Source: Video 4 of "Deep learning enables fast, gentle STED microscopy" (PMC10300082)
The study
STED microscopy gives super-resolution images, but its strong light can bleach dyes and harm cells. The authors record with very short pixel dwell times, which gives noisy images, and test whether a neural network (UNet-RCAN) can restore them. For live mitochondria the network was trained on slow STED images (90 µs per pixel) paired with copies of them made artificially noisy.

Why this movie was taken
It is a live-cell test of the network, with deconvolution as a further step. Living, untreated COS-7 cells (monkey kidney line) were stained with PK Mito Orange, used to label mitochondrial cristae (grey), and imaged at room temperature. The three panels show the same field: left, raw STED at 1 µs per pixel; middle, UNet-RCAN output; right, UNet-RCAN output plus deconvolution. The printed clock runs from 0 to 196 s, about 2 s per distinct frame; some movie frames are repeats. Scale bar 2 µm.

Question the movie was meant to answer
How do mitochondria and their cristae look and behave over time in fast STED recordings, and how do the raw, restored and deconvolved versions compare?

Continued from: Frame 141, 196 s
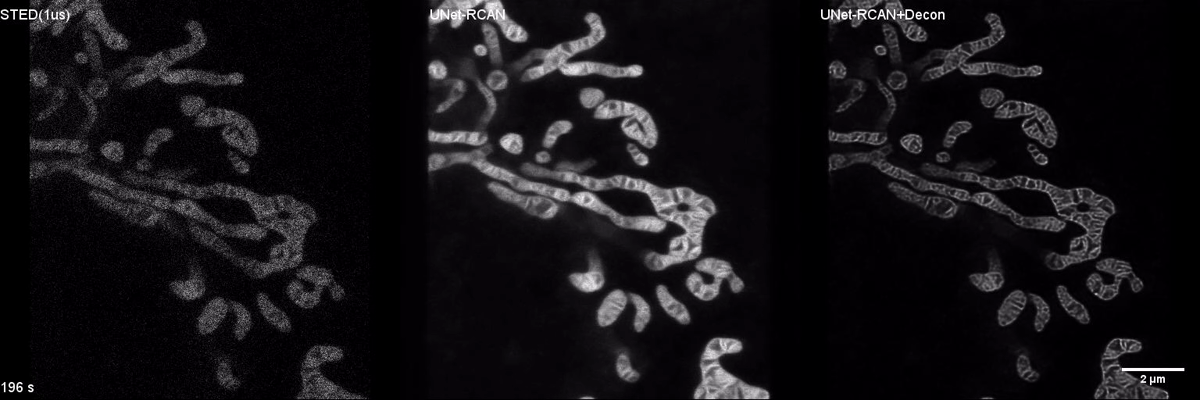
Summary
COS-7 mitochondria are double-membrane tubules whose folded inner membrane carries the respiratory machinery. From other work, motors and ER contacts pull on them, DRP1 divides them, mitofusins and OPA1 fuse them, and MICOS, OPA1 and ATP synthase dimers shape cristae. Here the tubules kept changing shape while ladder-like cristae persisted. A two-lobed mitochondrion filled out its neck by 14 s instead of dividing, and another reversed its pinch after 82 s. A network arm apparently shed a small tip between 24 and 36 s, the best division candidate. The triangular plate touched the network at 58 s, unfolded into a hooked tubule while held at that point, and released only at 94 s. Its beaded knob kept a narrow neck from 82 s to the end without lasting division. Contacts at 118 s and 156–170 s separated or proved ambiguous; the rod and long tubule met at 180–184 s, parted, and met again at 196 s. The network's lower limb repeatedly faded and returned, probably by moving in depth. No general swelling or fragmentation developed, despite imaging at room temperature; one dim ring-shaped mitochondrion appeared at about 122–148 s.

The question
The movie answers partly. It clearly shows tubules bending, constricting and making contact within seconds, with cristae mostly transverse but arced or ring-like in broad regions. At 0, 64, 106 and 196 s, raw STED supports tubule outlines, pores and larger shape changes, but few individual cristae. UNet-RCAN makes the crista bars legible, and deconvolution thins them and sharpens the mitochondrial boundary. Tubule-scale agreement between panels supports the outlines; the finest folds lack a slow-scan reference of the same live moment. Individual cristae cannot be tracked securely through these notes. Raw mitochondrial signal fell only about 5% over 196 s, if the display was not rescaled. In the study's slow-scan movie with the same dye, brightness fell about a quarter by 182 s, and tubules swelled toward rounded bodies over the following minutes. That favours the short dwell time, but those were HeLa cells and there is no unilluminated control.

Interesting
1. Contacts often release. Hook–network (58–92 s), rod–branch (118–124 s), the curl's small partner (176–180 s) and rod–long tubule (180–184 s, renewed at 196 s) held for seconds to over 30 s, then parted. This could be failed tethering, kiss-and-run exchange or overlap. Confidence is high for apparent separation, low for mechanism. Photoactivated matrix GFP would test mixing; volumetric imaging would test overlap.

2. Constrictions can reverse (0–14 s; after 82 s) or persist undivided (the hook's knob, 82–196 s). DRP1 assembly may have stalled, tension relaxed, or only the inner compartment pinched, as reported in neurons (PMC5472732). Confidence is moderate that narrowing reversed, low about cause. An outer-membrane marker with tagged DRP1 and ER, plus DRP1 knockdown, would distinguish these.

3. The network's broad region surrounds a changing pore, with cristae framing dark compartments (106 s) and appearing roughly radial around it at 196 s. Membrane curvature or tension may orient cristae, and nucleoids may occupy the gaps, as they do between crista groups in HeLa cells (PMC6712041). Confidence is moderate for the pore, low for crista geometry. Slow STED or correlative electron tomography, a DNA label and MICOS depletion would test this.

